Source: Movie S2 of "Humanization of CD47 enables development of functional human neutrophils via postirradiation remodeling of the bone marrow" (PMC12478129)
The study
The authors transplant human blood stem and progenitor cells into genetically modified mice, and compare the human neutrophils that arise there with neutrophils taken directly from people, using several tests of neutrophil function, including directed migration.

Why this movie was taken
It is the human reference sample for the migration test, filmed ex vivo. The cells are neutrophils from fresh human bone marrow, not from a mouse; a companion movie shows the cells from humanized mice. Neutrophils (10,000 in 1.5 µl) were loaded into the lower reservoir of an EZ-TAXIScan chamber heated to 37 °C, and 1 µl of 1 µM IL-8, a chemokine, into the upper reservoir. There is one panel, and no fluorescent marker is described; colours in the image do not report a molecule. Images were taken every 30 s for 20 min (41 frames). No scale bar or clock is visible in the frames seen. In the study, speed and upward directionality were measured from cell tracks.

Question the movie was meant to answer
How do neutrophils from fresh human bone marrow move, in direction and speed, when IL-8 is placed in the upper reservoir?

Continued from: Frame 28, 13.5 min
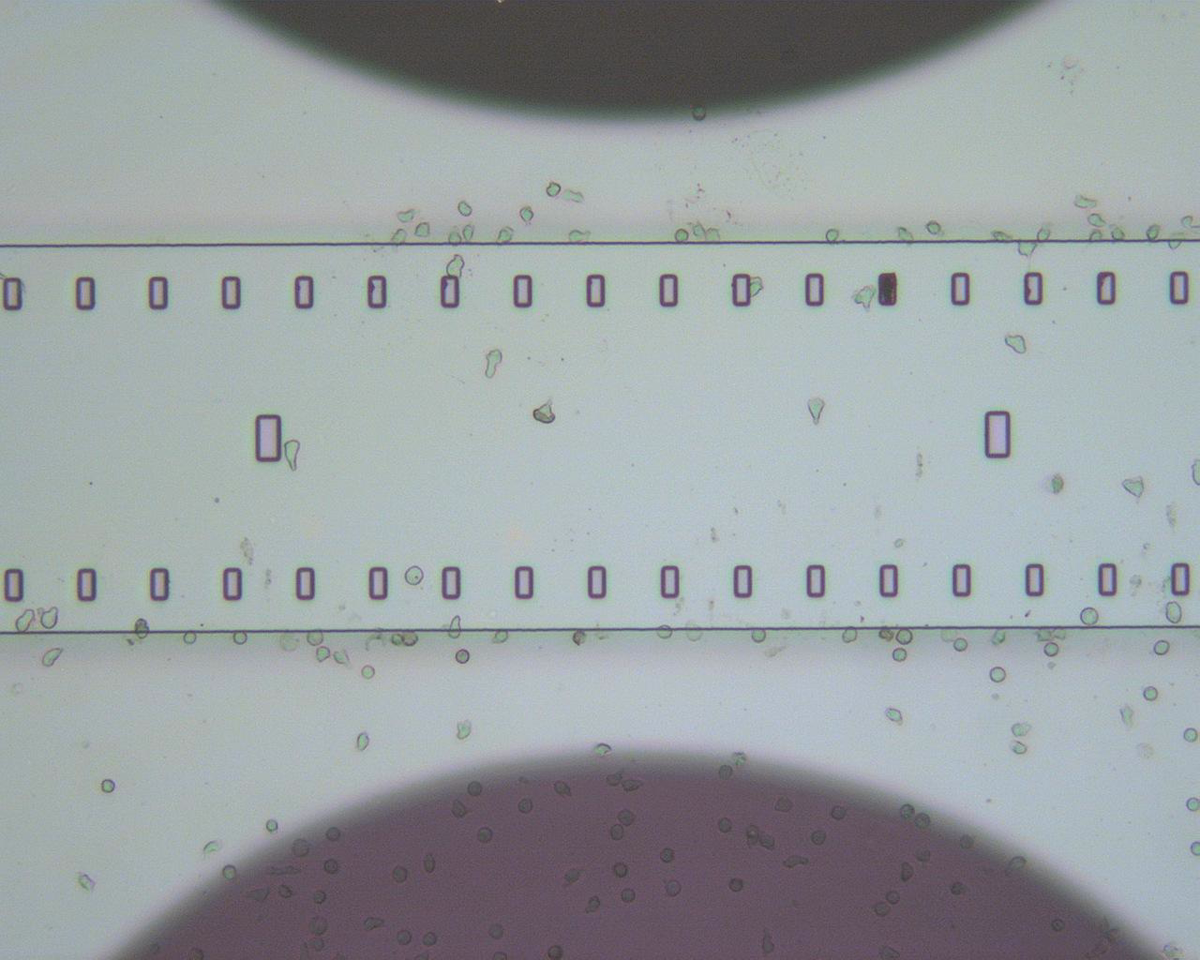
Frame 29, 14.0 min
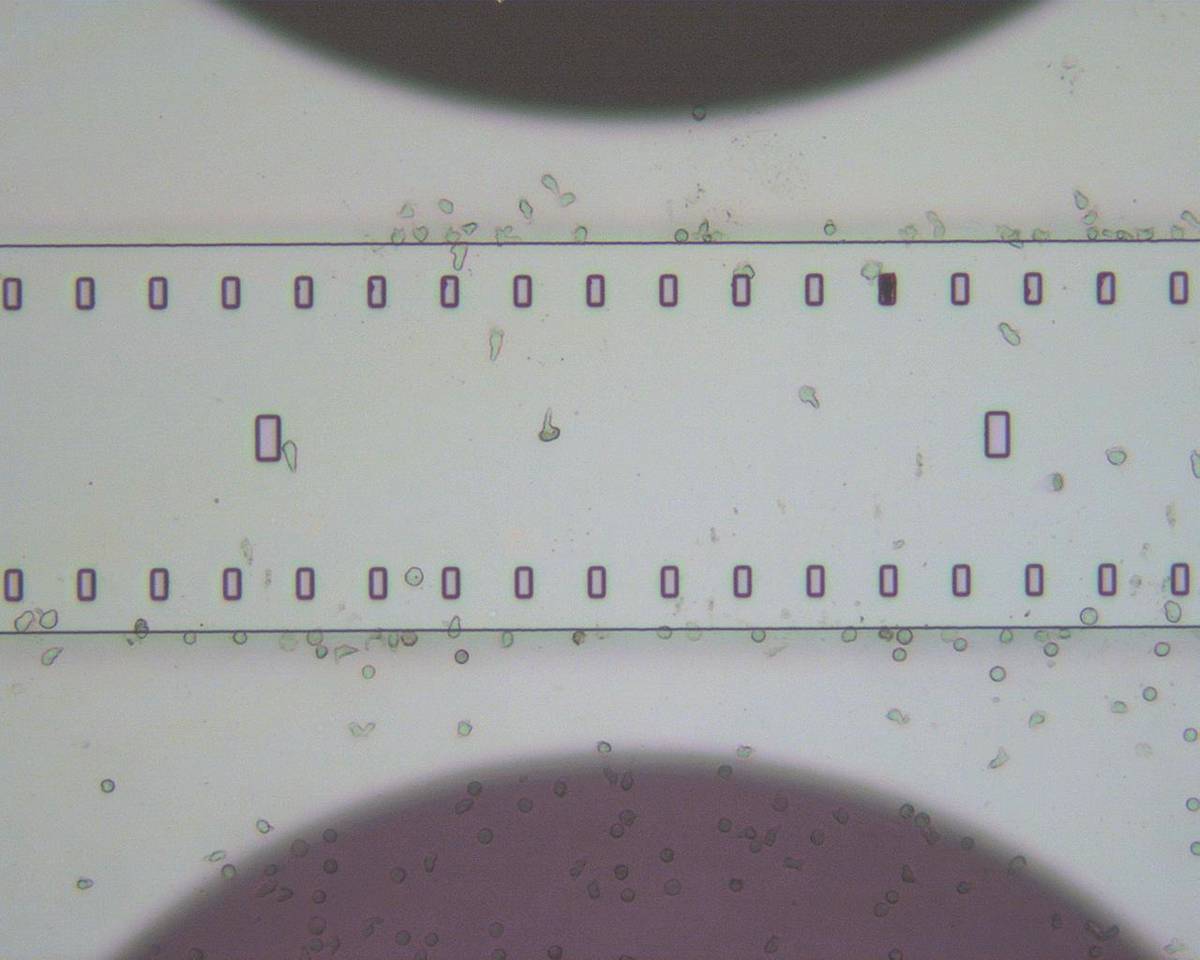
Human marrow neutrophils are completing the last climbs, but pace within the thinning mid-terrace group still differs from cell to cell. The late climber farthest to one side covers over two round-cell diameters in 30 s, while the once-oblique cell and the one highest on the opposite side gain only about one. Both have a broad front and trailing tail, so clear polarity does not guarantee speed. A cell beside the central post hardly moves.

The stranded cell moves about one more diameter away from IL-8, its body rounded and its tail drawn into a thin strand pointing upward. The rear probably adheres while the misdirected front keeps pulling.

Two neutrophils get past upper posts, one edging around its obstacle. Cells beyond the lip mostly reshape in place.

In the reservoir, two adjacent neutrophils part, one toward IL-8 and one away, each by about a diameter. This weakens my suggestion of a cue there and favours spontaneous crawling. No new entry is visible.

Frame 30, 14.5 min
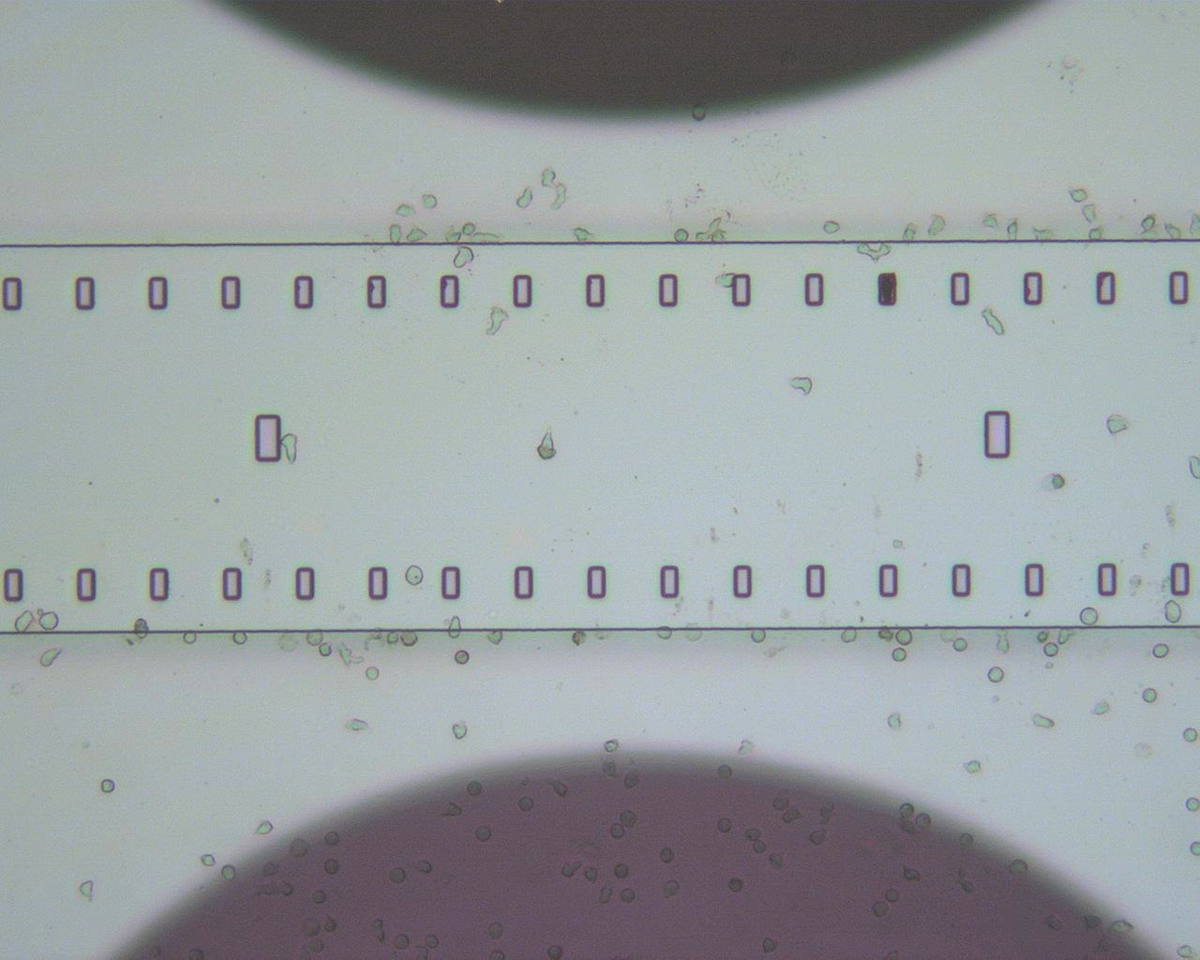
Human marrow neutrophils at the end of the climb are steering less cleanly, though the late climber still covers about two round-cell diameters in 30 s. The highest cell on the opposite side gains about one and a half, and the highest on the late climber's side about one while veering sideways. The once-oblique cell, upright a minute ago, turns broadside again and gains less than one, so its realignment did not last and reorientation again costs pace.

The stranded cell moves about one more diameter away from IL-8, and its thin strand shortens into a tapered tail. Its rear is probably detaching as myosin contracts, so an anchored rear is not what keeps its polarity reversed.

One neutrophil spreads broadside just beneath the upper lip, and another passes sideways around its post without climbing; both are probably negotiating chamber edges.

At the lower lip, a round cell elongates without entering. Two irregular reservoir cells become compact, one after drifting mainly sideways, consistent with transient, undirected activation.

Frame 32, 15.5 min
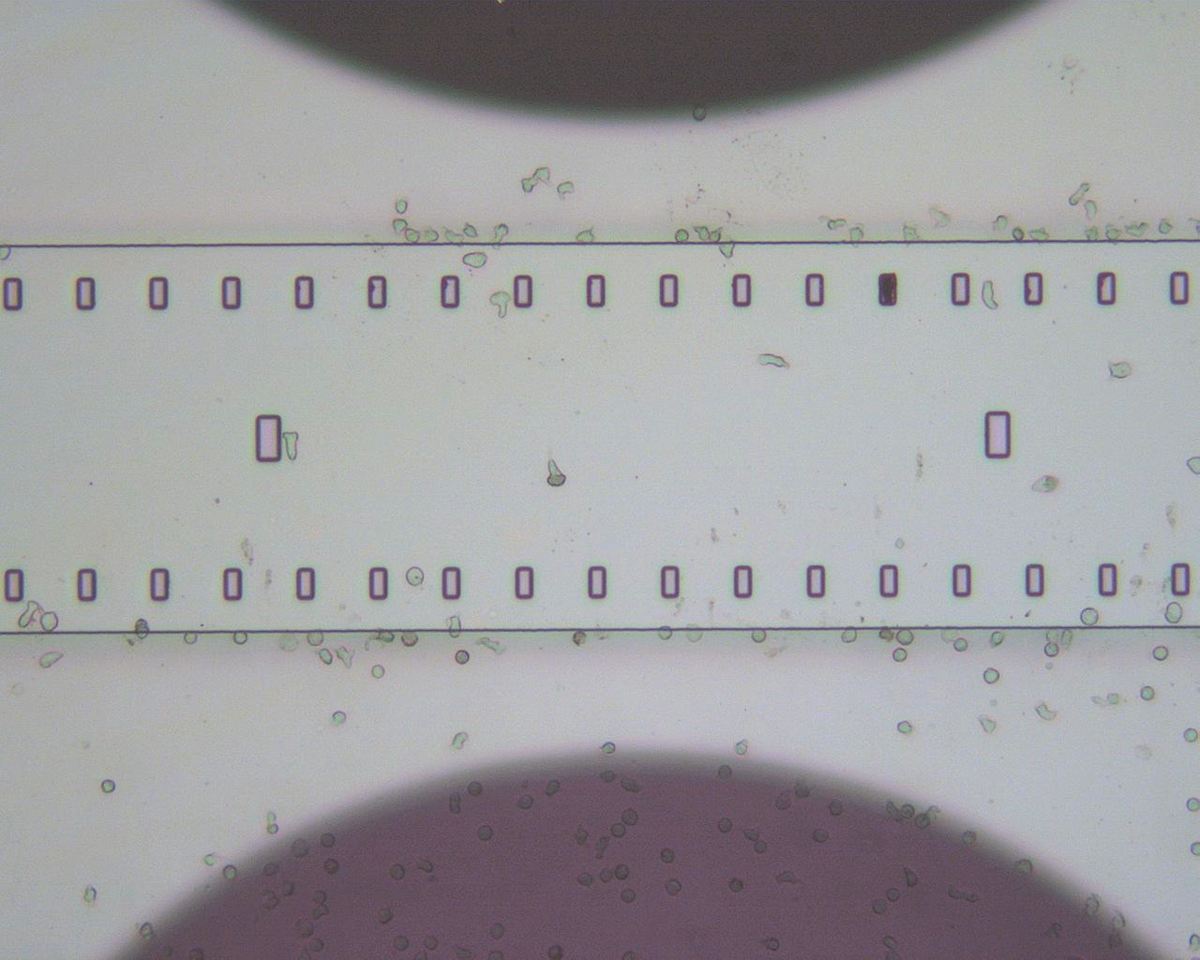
Human marrow neutrophils are still crawling toward IL-8, with uneven conversion of polarity into progress. The late climber gains nearly four round-cell diameters in a minute, roughly 36 µm/min. The highest cell on its side gains about two, and the highest on the opposite side just over one while bending. The broadside cell turns upright within 30 s, then sideways again, gaining about one and a half; its axis is probably unstable as fronts compete, so realignment need not last.

The stranded cell moves nearly two more diameters away from IL-8, now with a broad lower front and tapered tail, as expected of an active crawler steering the wrong way. The compact, granular mid-terrace cell spreads sideways almost in place, while the cell beside the central post hardly moves.

The cell spread broadside beneath the upper lip has apparently crossed, and another reaches the lip. One reservoir cell creeps over two diameters toward IL-8, which keeps a weak cue there possible, but no clear new entry occurs.

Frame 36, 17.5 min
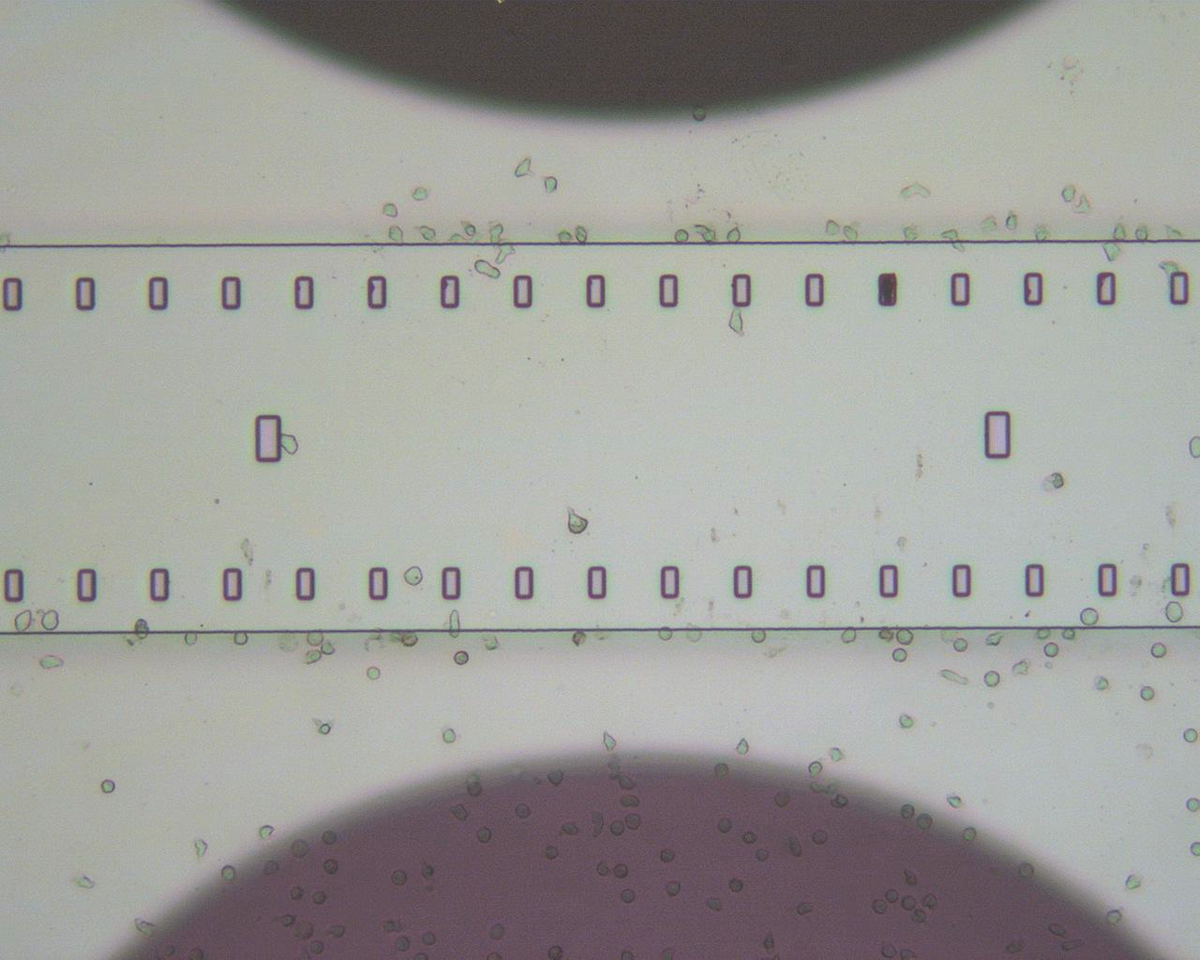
Human marrow neutrophils are finishing the migration with few directed climbers left, and faults in polarity range from brief to long-lived. The late climber reaches the upper lip area about six minutes after leaving the lower lip, having outpaced cells that started well before it. The broadside cell drifts sideways for about a minute, then turns upright with a broad upper front and gains about two and a half round-cell diameters, so its axis can still be corrected by the gradient. The stranded cell instead moves over three diameters farther from IL-8. Its tail repeatedly lengthens and shortens, probably as front protrusion alternates with rear release and myosin contraction.

The cell beside the central post and the compact mid-terrace cell round up almost in place, suggesting lost polarity. Two neutrophils crowd beneath the upper lip, one pausing there, while another edges past a post to reach it.

In the reservoir, several irregular cells creep toward IL-8, one by about three diameters in a minute, strengthening the case for a weak cue. Others drift sideways or stay round, and no clear new entry occurs.

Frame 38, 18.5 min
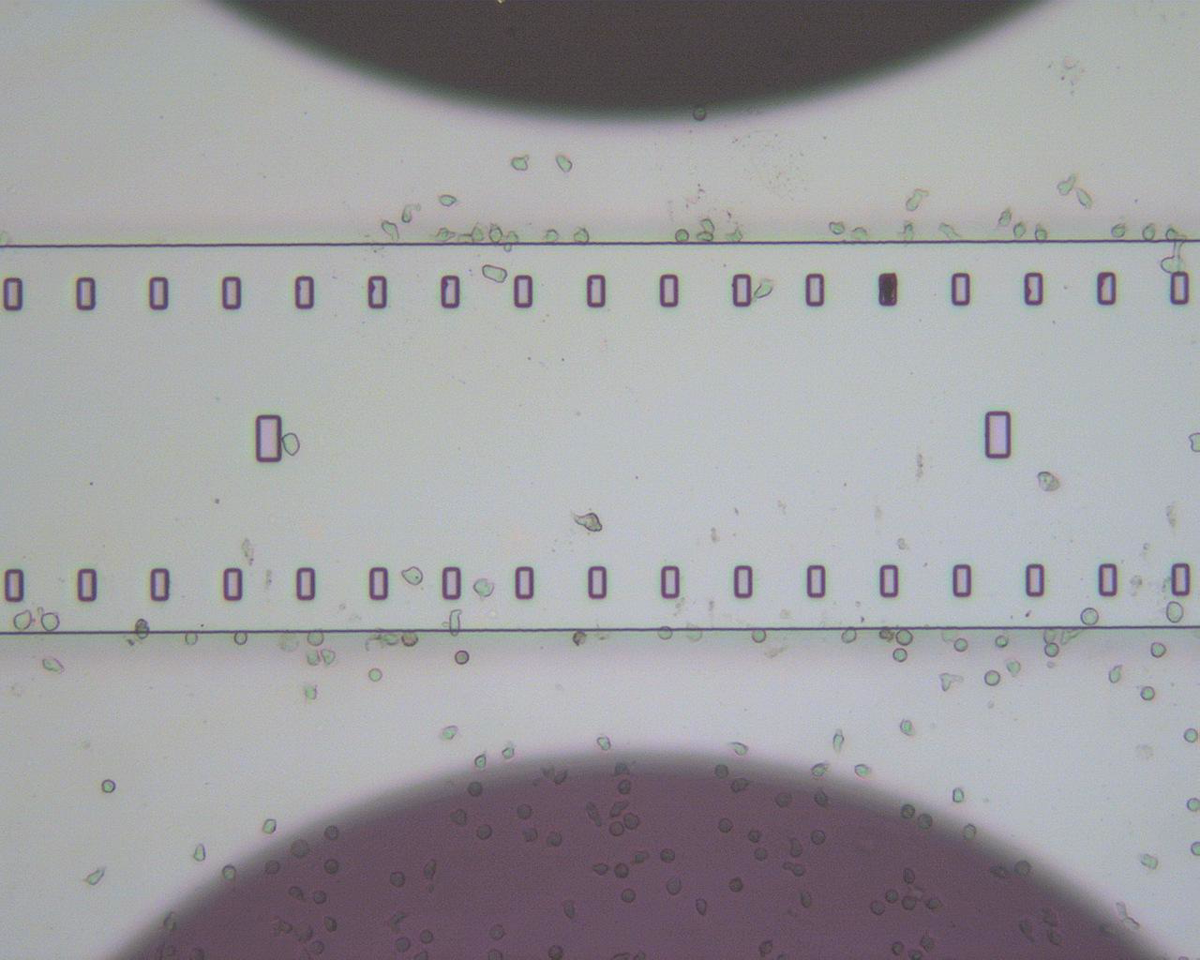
Human marrow neutrophils are still being recruited near the end of the assay. One irregular cell leaves the lower lip and climbs between the lower posts, covering about three and a half round-cell diameters in a minute (roughly 30-36 µm/min). A late starter therefore keeps the early pace, so a usable IL-8 gradient probably remains.

The formerly broadside cell works around an upper post and gains about two diameters. Another cell apparently crosses the upper lip from the crowded pair beneath it, while one near the far edge probably drifts sideways under the lip.

The stranded cell stops retreating: it shifts less than one diameter sideways with its tail now pointing sideways, so its reversed axis was long-lived but not fixed. The compact mid-terrace cell stretches and rounds again without climbing, and the cell beside the central post stays still.

In the reservoir, one neutrophil creeps over two diameters toward IL-8, but round neighbours stay put, consistent with a weak cue sensed by only some cells.

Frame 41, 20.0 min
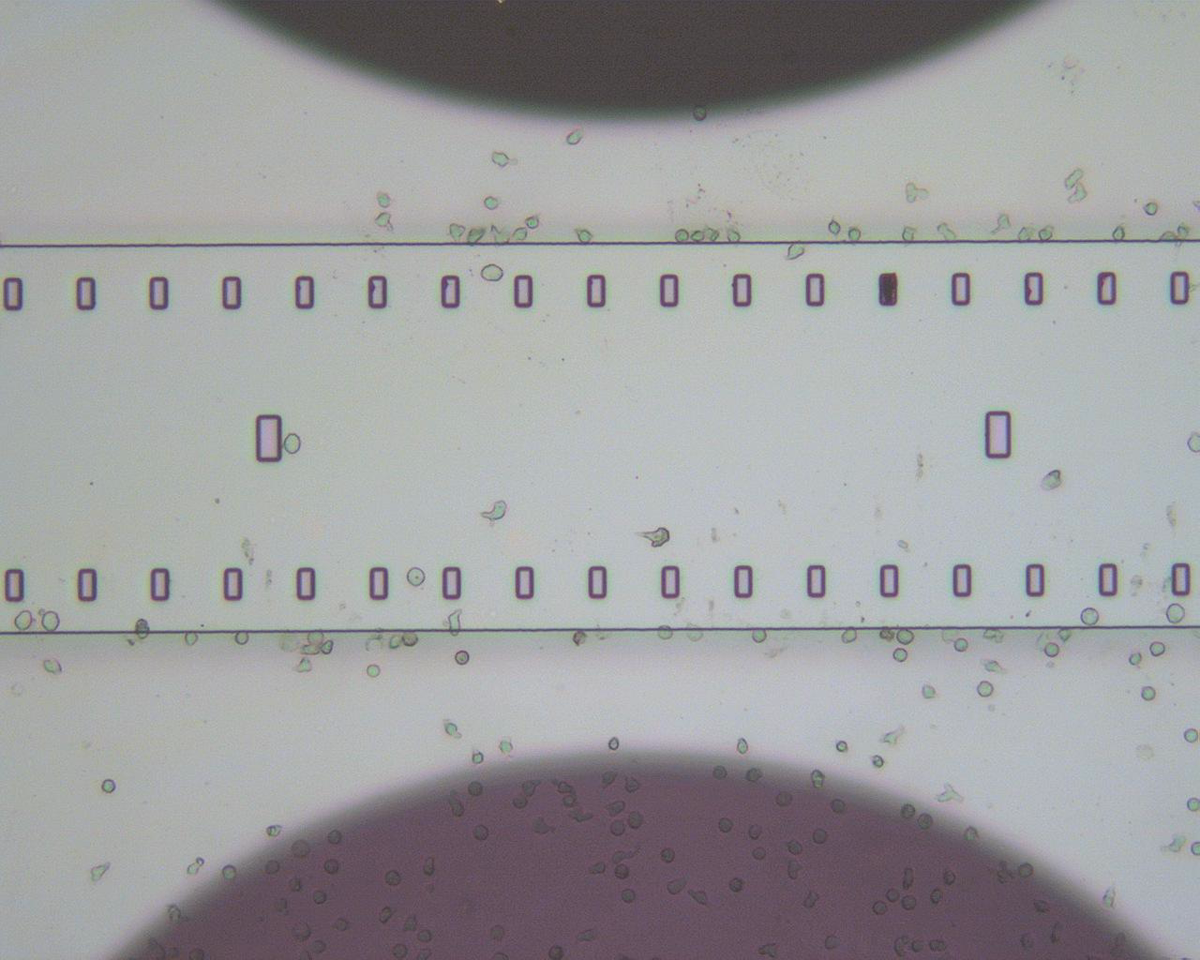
Human marrow neutrophils finish the assay with a usable gradient but almost no climbers left. The last entrant climbs about five round-cell diameters in 90 s (roughly 30-35 µm/min), keeping the early pace even as its front spreads and its tail hooks sideways. The formerly broadside cell gains over two and reaches the upper lip, and the cell near the far edge has apparently crossed it.

The stranded cell moves again, nearly five diameters, mostly across the gradient with its tail trailing. Its pause was therefore a turn, and its motor works while steering fails, pointing to faulty sensing or a poorly anchored axis. The cell beside the central post stays round.

About thirty neutrophils now lie past the upper lip, most within a diameter or two of it. A few have crept much farther, and the foremost gains nearly two more diameters toward the source while a neighbour goes sideways, so a weak cue probably persists there.

In the reservoir, several irregular cells round up and at least one moves away from IL-8. Over the last ten minutes, however, most moving cells there gained ground toward the terrace, which fits a weak cue or spread out of the crowded well. No new entry is clear, so directed crawling was fast in the cells that entered, while many never joined.

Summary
Human marrow neutrophils turn an IL-8 gradient into directed crawling. From other work, IL-8 acts through G-protein-coupled receptors, with Rac1 actin assembly at the front and RhoA-driven myosin contraction at the rear (PMC9630475); none of these was imaged here. At 0 min most cells were round and crowded at the lower lip. By 0.5-1.5 min several were climbing with broad fronts and trailing tails, and a second wave followed by 2.5-4 min. The first arrivals reached the upper lip around 6 min. About nine cells lay just past it at 9.5 min, about twenty at 12 min and about thirty at 20 min, while the terrace emptied.

Steering was biased rather than exact: cells turned broadside, split their fronts or veered, and most but not all recovered. Contacts rarely halted climbing, though one pair stayed together for about five minutes before one member stalled. Entry became rare after about 6.5 min, with clear late starters only near 7.5, 11.5 and 18 min; all three kept the early pace. Past the upper lip most cells slowed and rounded, but a few crept on toward the source by several diameters. Many lower-lip and reservoir cells never joined.

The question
Most neutrophils that enter the terrace move toward IL-8. Taking the terrace as 260 µm (PMC3882058), the median speed of moving cells over 30 s steps is about 27 µm/min (middle half 18-34), with 92% of steps upward and almost no net sideways drift. Speed depends little on height, and good climbers cross in six to seven minutes. The 3.5 and 9.5 min frames show cells spread along the climb; 14 and 20 min show them gathered on the IL-8 side. Still neighbours argue against bulk flow.

The movie answers direction clearly for entering cells and speed fairly well. The scale is taken from the device, and automatic tracks of about 37 cells omit those that stalled or reversed; the study's own tracks are the reference. Without a no-IL-8 control, this movie alone cannot separate gradient sensing from every other directional bias.

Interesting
First, the early leader reversed. It reached an upper post first at about 4.5 min, slipped back below it by 7.5 min, pulled free near 11.5 min and crawled away from IL-8 until about 17.5 min at roughly 20 µm/min, then mostly sideways. I am confident of its identity, since its dark, granular body can be followed throughout, but not of the cause. A second dark, granular cell flattened and stalled at about 9 min, so these may be a different granulocyte type or a damaged state. Receptor desensitisation, which limits Cxcr1-driven clustering in zebrafish wounds (PMC6856356), or unstable polarity could also explain the reversal. Staining for cell type and surface CXCR1/CXCR2, and re-challenge with another attractant, would help.

Second, several round cells stayed by the lower posts from 9.5 to 20 min, while others climbed past. This probably reflects differences between cells, such as maturity or receptor level, but damage or trapping is possible. Viability dye with CD10, CD16 and CXCR2 staining could test this.

Third, entry fell early, yet late entrants crawled fast, so the gradient had probably not collapsed. In the companion movie, where the reservoir is packed with cells, entry continues for all 20 min, which favours depletion of responsive cells here, although those cells come from humanized mice. A tracer for the gradient, fresh cells added late and receptor blockade would test this.

